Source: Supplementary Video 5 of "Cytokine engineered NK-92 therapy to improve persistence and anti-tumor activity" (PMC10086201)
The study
The authors engineer the human natural killer line NK-92, which normally needs added IL-2, to carry IL-2 tethered to its own plasma membrane ("MBP NK" cells), and compare these with parental NK-92 cells in culture and in mice.

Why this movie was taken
It is one of six live confocal movies of effector cells confined with K562 human leukaemia cells in PDMS microwells, in medium without added IL-2. Blue: effector cells (CellTracker blue). Green: K562 (calcein AM, a live-cell dye). Red: ethidium homodimer 1, which marks dead cells; the MBP construct also carries mCherry. Grey: transmitted light, showing the rounded square wells. One field, with a central well and parts of its neighbours; cell numbers differ between wells. The caption does not give effector type or effector-to-target ratio; from file order and the central well, probably MBP NK at 1:1, but this is unsure. No clock or scale bar is printed; frame interval unknown.

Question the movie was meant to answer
How do effector and target cells sharing a well behave over time, and does either cell's state change, and when?

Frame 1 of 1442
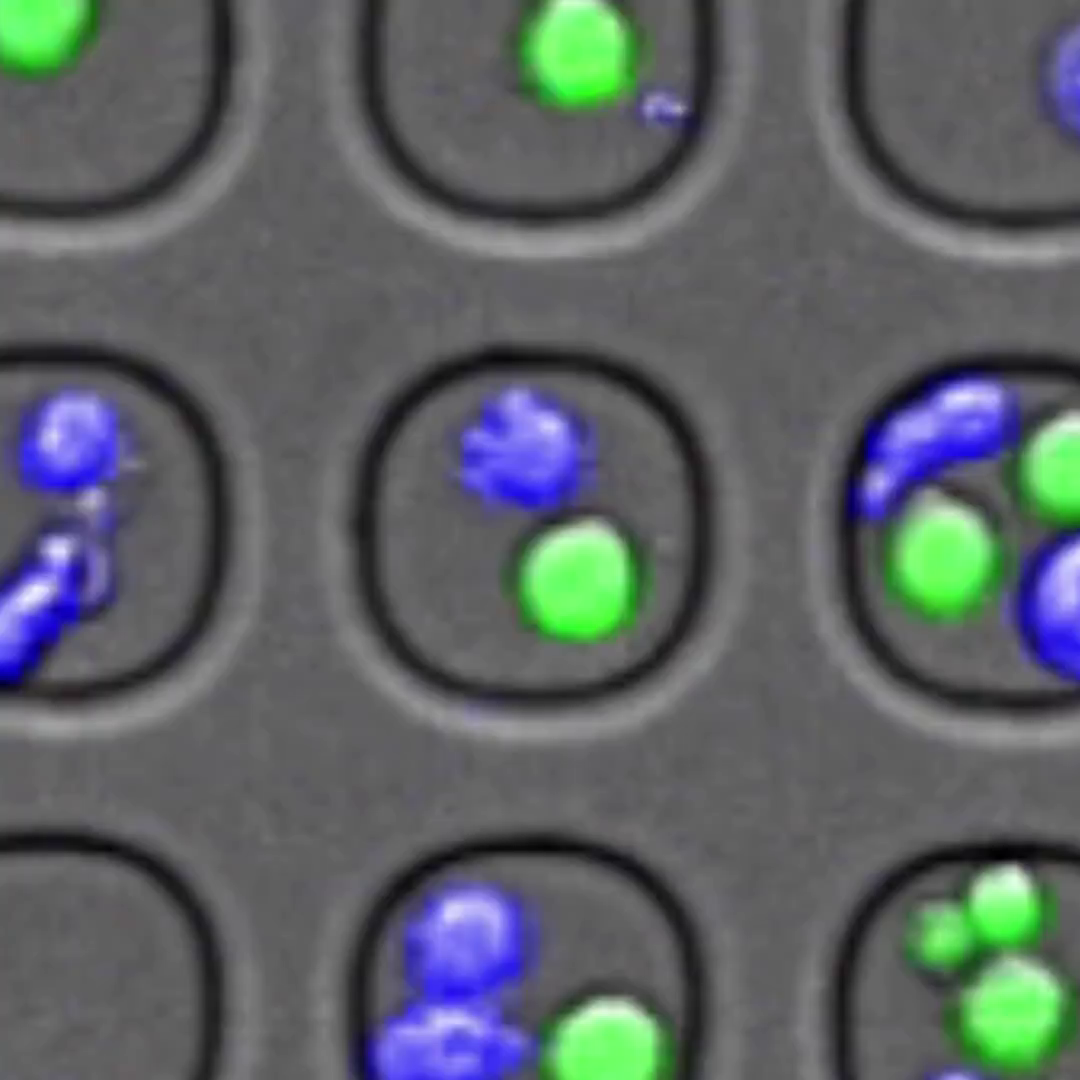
Each microwell traps a small, countable group of human NK-92 killer cells with K562 leukaemia cells, so every meeting can be followed to its outcome. K562 cells display almost no MHC class I, so they barely engage the inhibitory receptors of NK cells; in other work, NK-92 cells crawl, adhere, build an immune synapse and release perforin and granzymes into the target. A killed K562 should lose calcein as its membrane leaks and its esterases stop working, then admit ethidium homodimer, which binds its DNA. The medium lacks IL-2, so the movie also tests whether the effector, probably carrying its own tethered IL-2, stays alive, motile and lethal.

At the start, the K562 cells are intact: they are smooth, round and full of calcein, with no evident ethidium signal. In the central well, one effector with a ruffled, protrusive edge sits just short of one K562, with no clear synapse yet. Each flanking well holds one elongated effector, a shape typical of crawling lymphocytes, and one rounder effector; the elongated cell in the crowded well curves beside a K562. The small calcein-bright bodies in the lower corner well may be small cells or fragments, and a sliver of CellTracker below its K562 shows that an effector shares that well. No mCherry is evident, so this frame cannot confirm the effector type.

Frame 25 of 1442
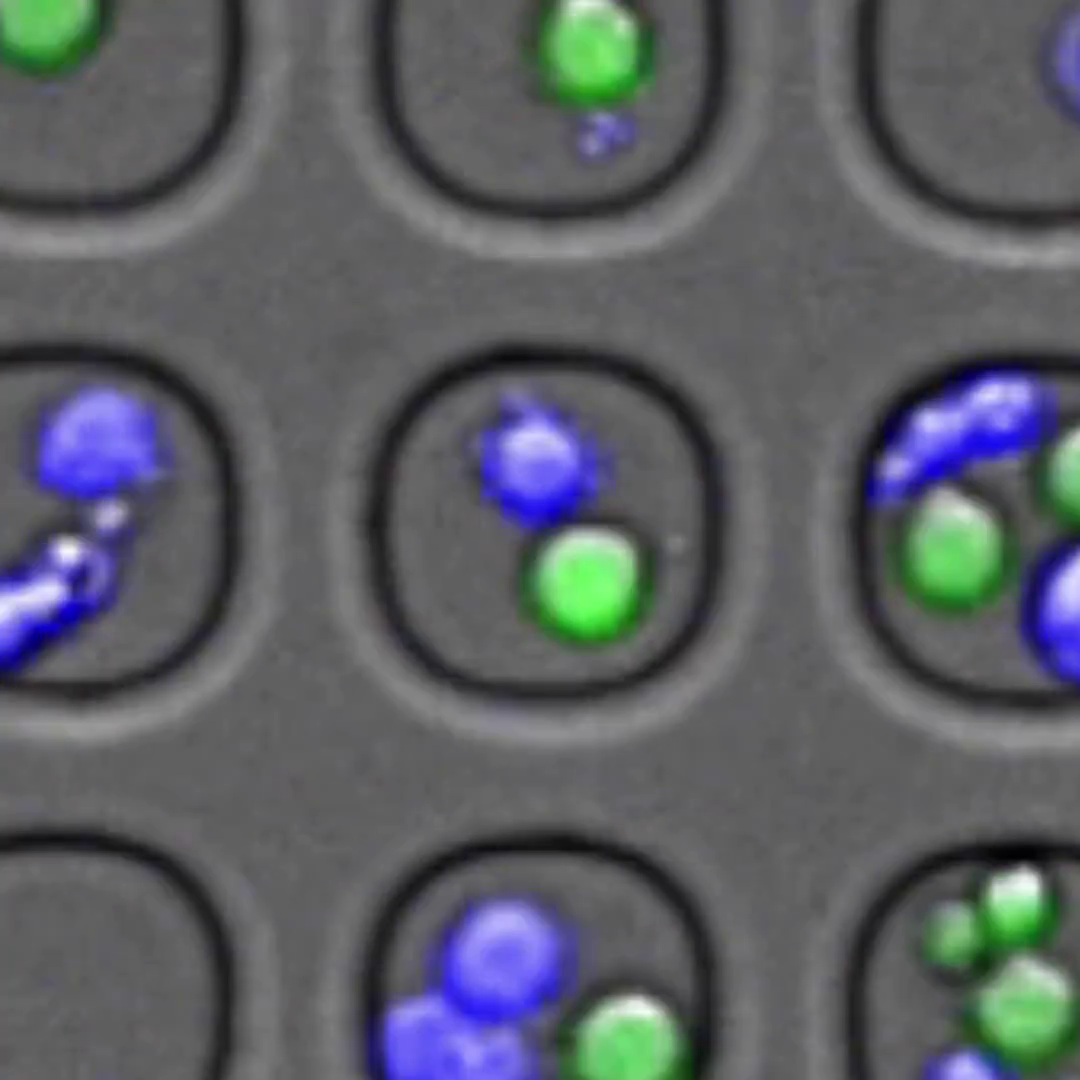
The effector in the central well has closed on its K562 neighbour and probably made first contact. It has drawn in its broad ruffles, become more compact and tapered toward the target, while fine protrusions persist around its edge. This fits actin-driven probing, in which receptors and integrins sample the target surface. A narrow touching point is not yet a synapse, which would normally flatten the two membranes together. Effectors in the wells beside and below also change shape, one rounding up and another broadening, so they remain mechanically active.

Calcein falls in nearly all the K562 cells, including those with no intact effector in view, while the central K562 stays comparatively bright. Killing would not strike separate wells together, so bleaching or gradual loss of dye is more likely. The targets keep their round outlines and show no ethidium signal, so there is no evidence of death yet.

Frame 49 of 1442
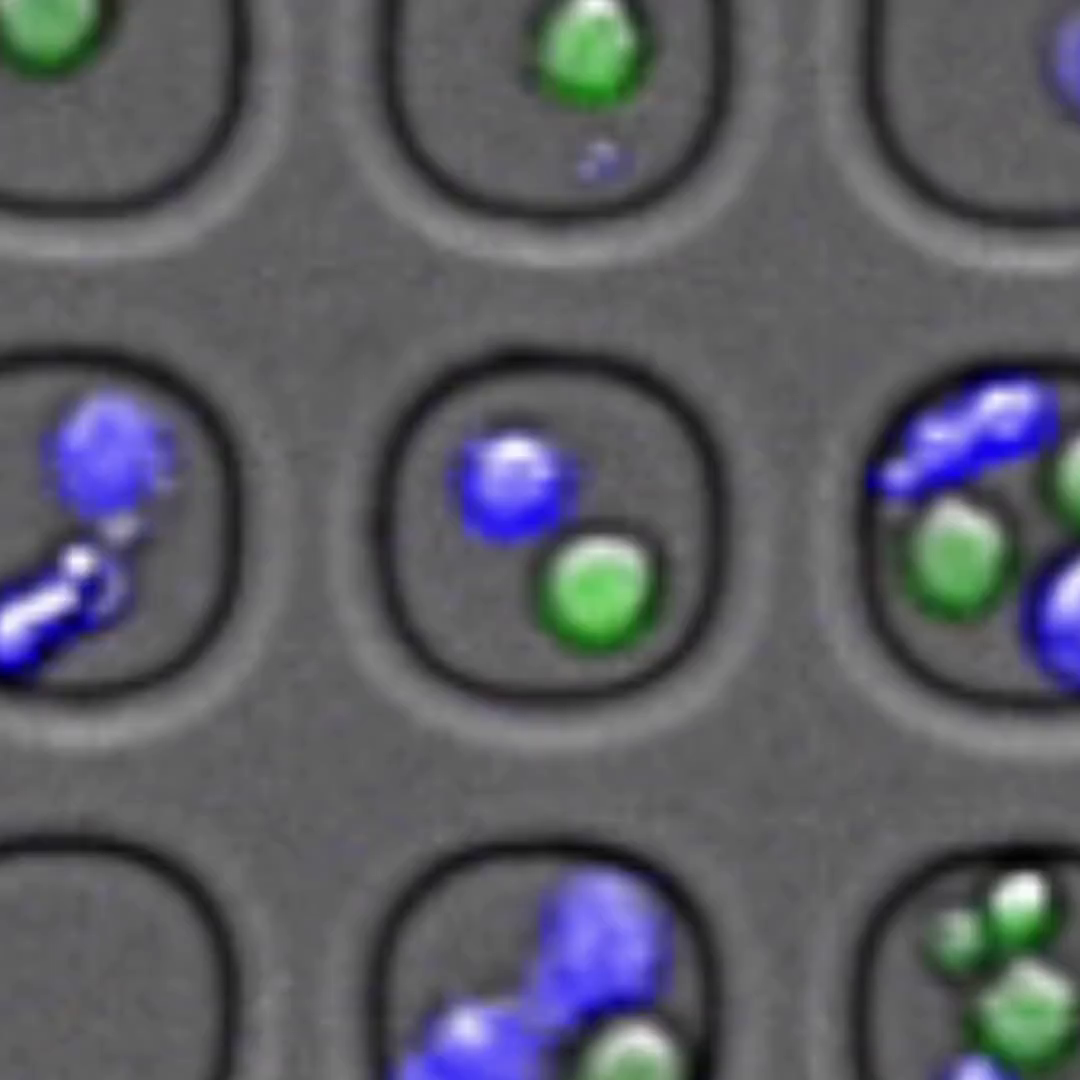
The first meeting in the central well did not mature into a stable, spread synapse. The effector has withdrawn its tapered tip and fine protrusions, rounded up and slid sideways, leaving only a narrow gap or glancing contact with a K562 that stays put. Retracted actin protrusions and released adhesions would explain this; brief touch-and-release probing is common among NK cells. The smooth, compact effector need not be failing, as it keeps its CellTracker signal.

In the well below, one effector has crawled around its companion toward the K562. It now stretches along the target's upper side, with a tapered rear still touching the other effector, the polarised shape of a migrating lymphocyte. Motility therefore persists without added IL-2, though too early to tell the effector types apart.

The central K562 has now dimmed too, as have targets in the other wells, which further supports shared bleaching or dye loss. With outlines intact and no ethidium signal, no killing is evident.

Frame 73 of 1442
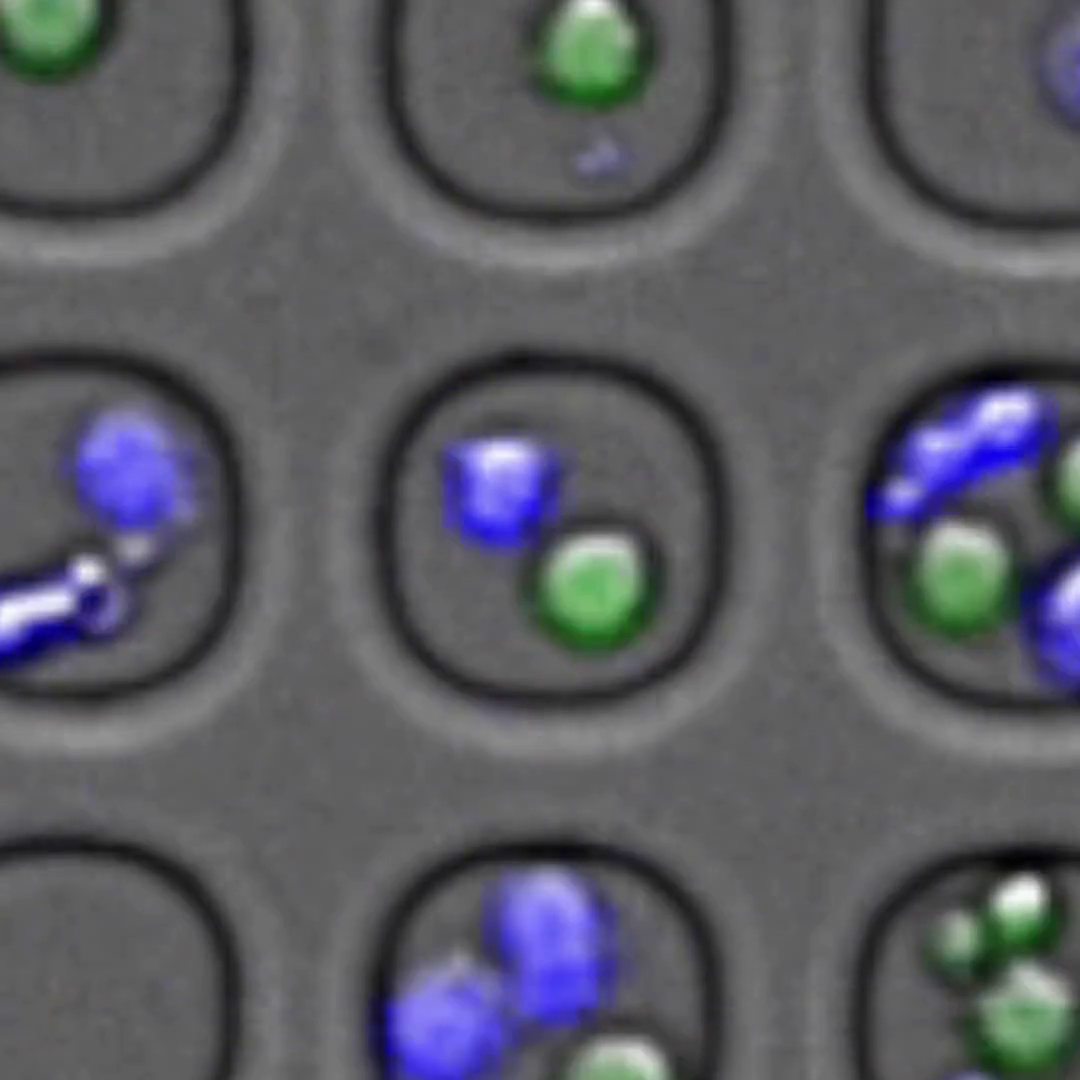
The effectors keep reshaping and repositioning themselves without committing to a target. In the central well, the effector has lost its rounded form and become angular, with two corners pushed out on the side away from the K562 and a blunt taper toward it. Renewed cortical actin activity would explain this, and it supports reading the earlier rounding as a pause rather than failure. The two cells remain close, but their facing membranes have not flattened into a broad synapse.

In the well below, the upper effector has left the K562's outer flank and shortened beside its companion, which has rounded up against the wall. The broad bridge between them has narrowed, probably as the migrating cell retracted its tail. One end still lies near the K562, so renewed contact is possible.

Calcein fades further in targets across separate wells, while their outlines stay smooth and no ethidium appears, so this is still more likely bleaching or dye loss than killing.

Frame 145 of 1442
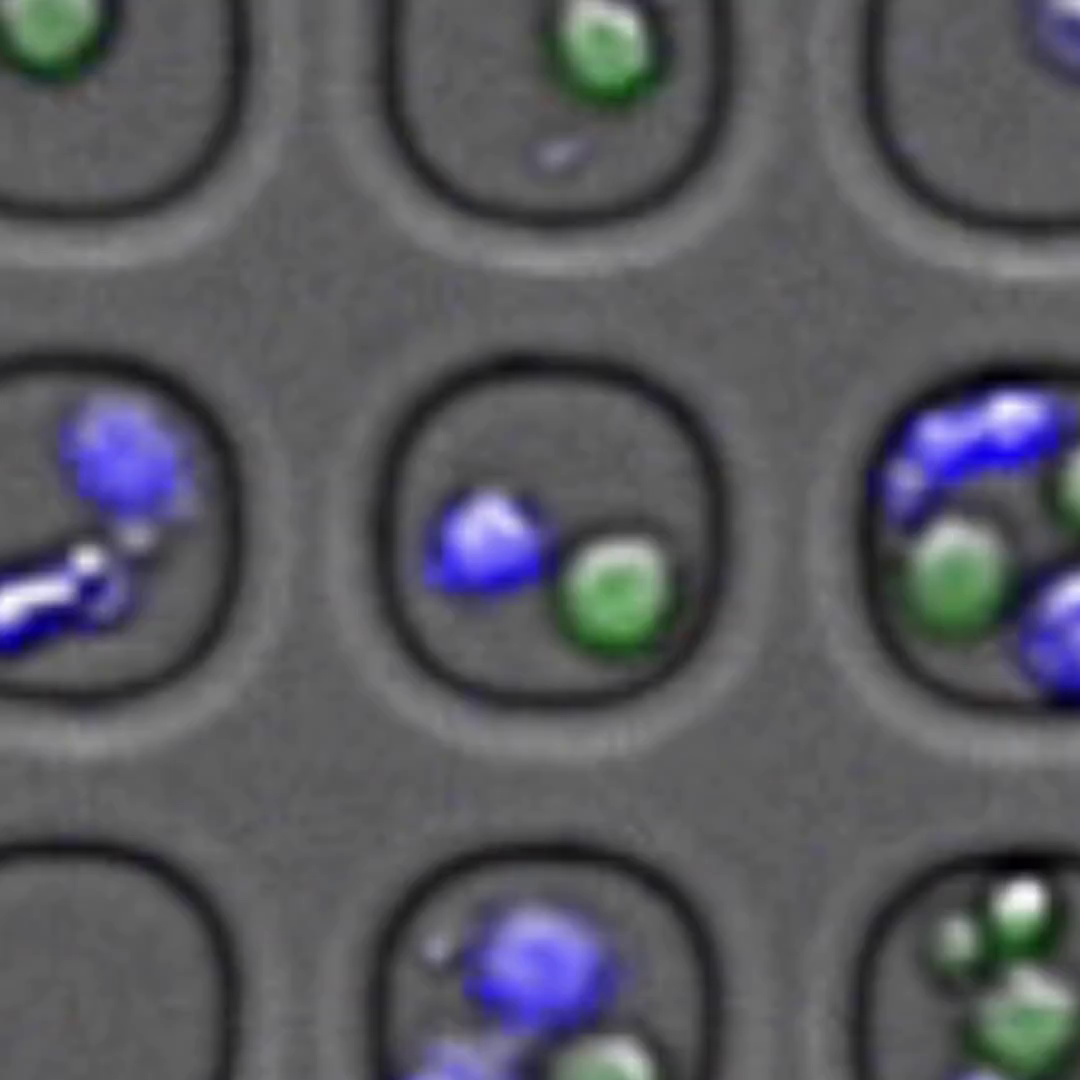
The central effector is still searching: it has crawled around its K562 neighbour without locking on. It rounded up, grew angular again, then moved to the target's flank, where it now has a blunt tip almost touching the K562 and a corner spread out behind. Such cycles of actin protrusion and retraction fit repeated surface sampling. The K562 shifted slightly away, perhaps nudged, and the pair still lack a broad, flattened interface.

In the well below, the upper effector stretched along the wall above its K562, swung back obliquely and then rounded up, while its companion moved deeper into the well. Their contact has loosened, so they were probably crawling neighbours rather than a stable pair. In the more crowded well, an elongated effector bends along the wall beside a K562, its narrow end close to the target. An out-of-focus CellTracker-positive body, probably a loose effector above the wells, drifts over the upper wells and is gone again, so a target can be visited briefly by a cell that does not share its well.

The K562 cells remain round and ethidium-negative as calcein dims across wells, so killing is still not evident.

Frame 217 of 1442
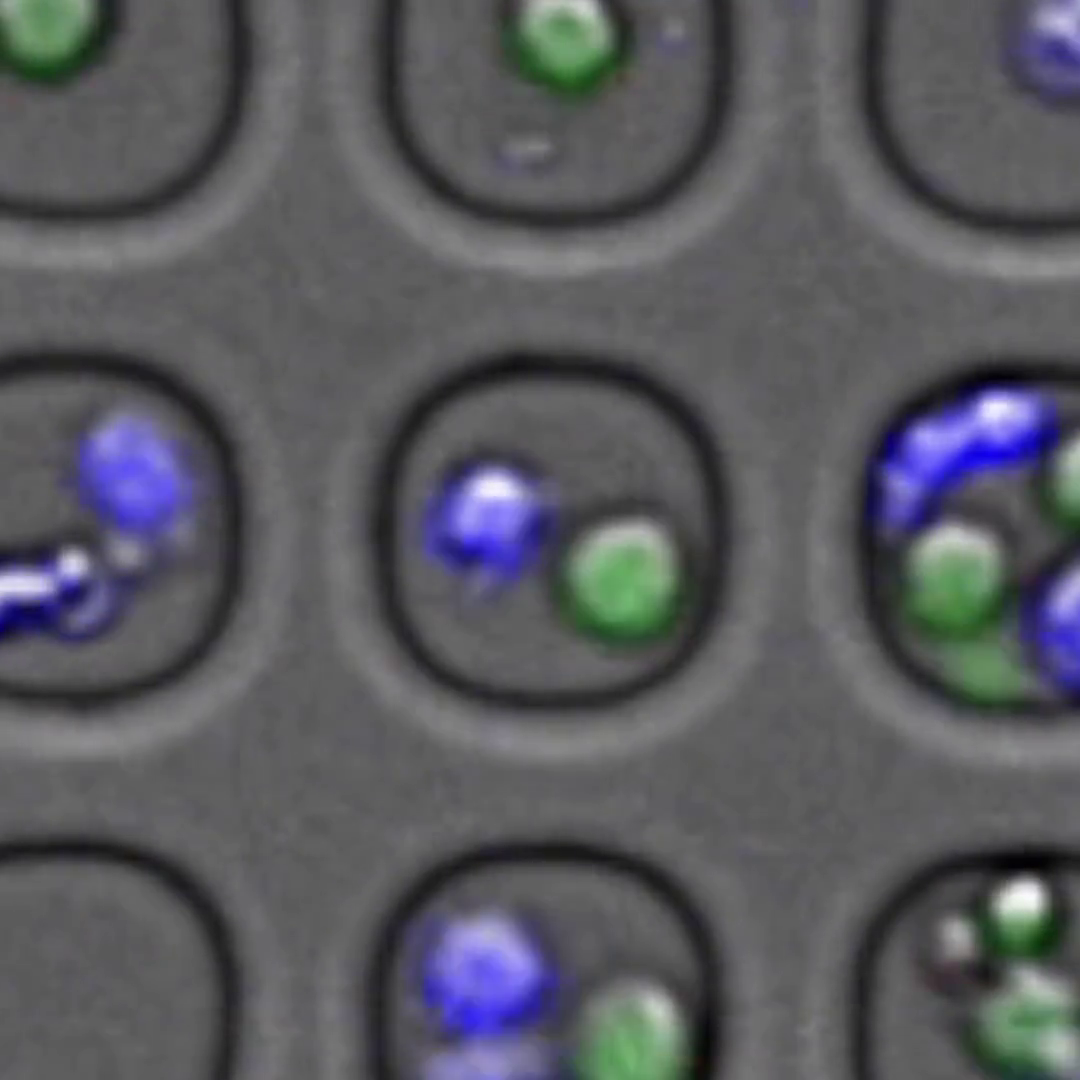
The first signs of cell damage appear, but outside the central pair. In the well with the calcein-bright small bodies, one body loses its calcein first and then gains a faint ethidium-channel signal at its edge. Its bright neighbour holds its dye, so this is a local membrane failure rather than shared bleaching. Whether an effector caused it is unclear, and a fragment could fail by itself. The larger K562 beside them stretches and then looks lumpy where a bright, rounded body lies against it, probably the effector of that well pressing on it.

In the crowded well, a K562 lengthens away from the elongated effector, and a smooth, calcein-filled lobe then appears at its far end, beside the second effector. It is probably a large bleb, cytosol pushed out where membrane detaches from cortical actin, as can follow perforin damage. Its retained calcein means it is still sealed, though a neighbouring cell sliding in is possible.

The central effector rounded up, lengthened slightly, then put out ruffles and fine protrusions, with a clear gap still separating it from an intact K562. It remains motile but uncommitted. Calcein has stopped falling in intact K562 cells, so their early dimming did not lead to leakage.

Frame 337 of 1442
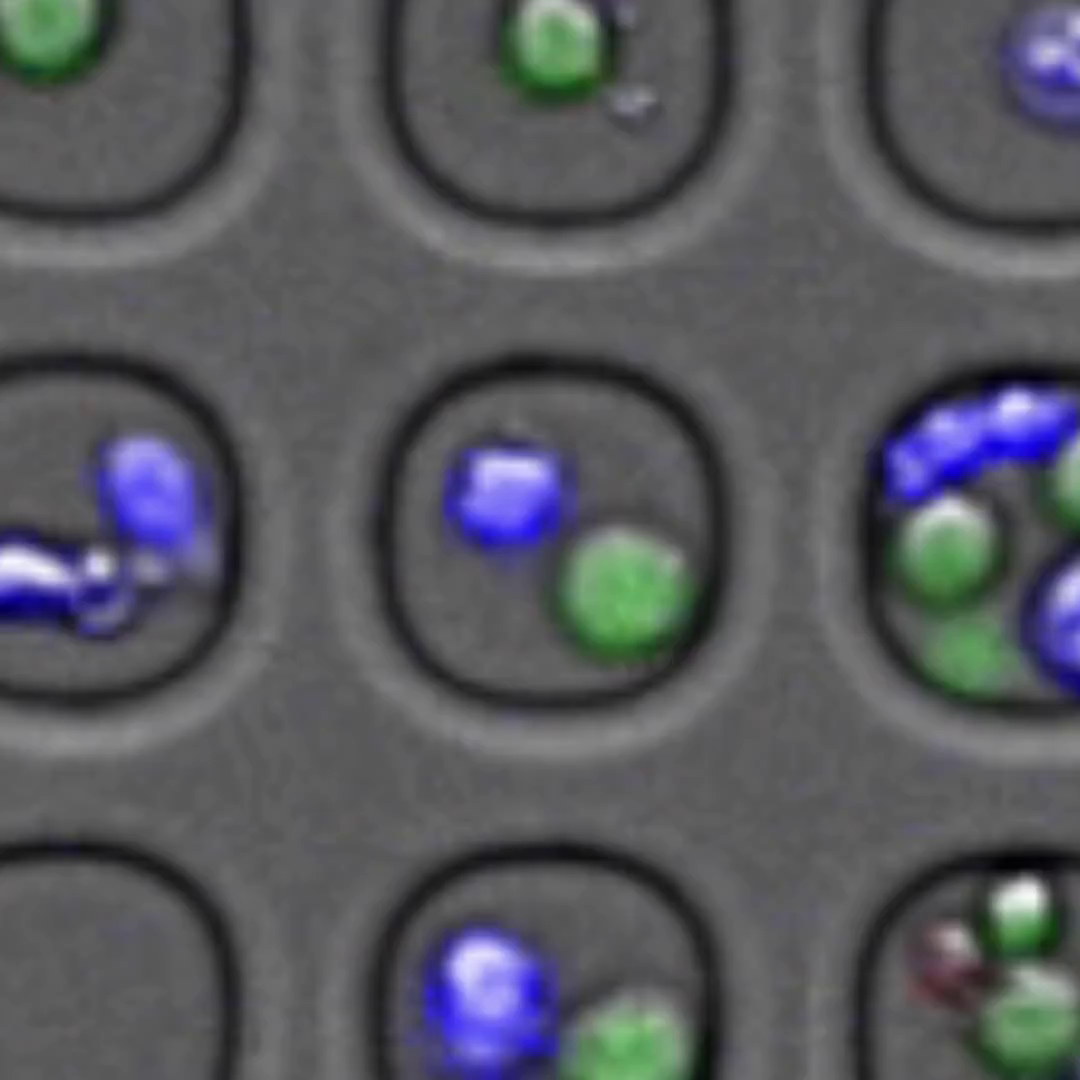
The central K562 is swelling while still sealed, probably the first sign that it is dying. Its calcein-filled outline grows by about 30% in area through this interval and its sharp rim softens, while the effector beside it stays crisp, so a focus shift alone is unlikely. Swelling with retained calcein and no ethidium fits water entry through small or repaired pores, or failing ion pumps, before outright leakage. The effector cycles through tapered, smooth oval and spiky forms into a compact, blocky one, with a gap remaining between the cells.

In the crowded well, the calcein-filled lobe persists and stays against the pole of its K562 as that cell shifts toward the elongated effector. It lacks the dark rim of a separate cell, which favours a bleb, though a cell at another depth is not excluded.

The damaged small body in the lower corner well has probably lost its membrane barrier for good: its ethidium-channel signal builds up gradually while its calcein stays low, as expected when dye reaches exposed nucleic acid. The larger K562 beside it looks smooth and round again once the pale, faintly CellTracker-positive body against it moves off, and it keeps its calcein.

Intact K562 cells elsewhere become somewhat brighter in calcein. Bleaching cannot reverse, so the earlier shared fade was at least partly a change in dye handling, focus or illumination.

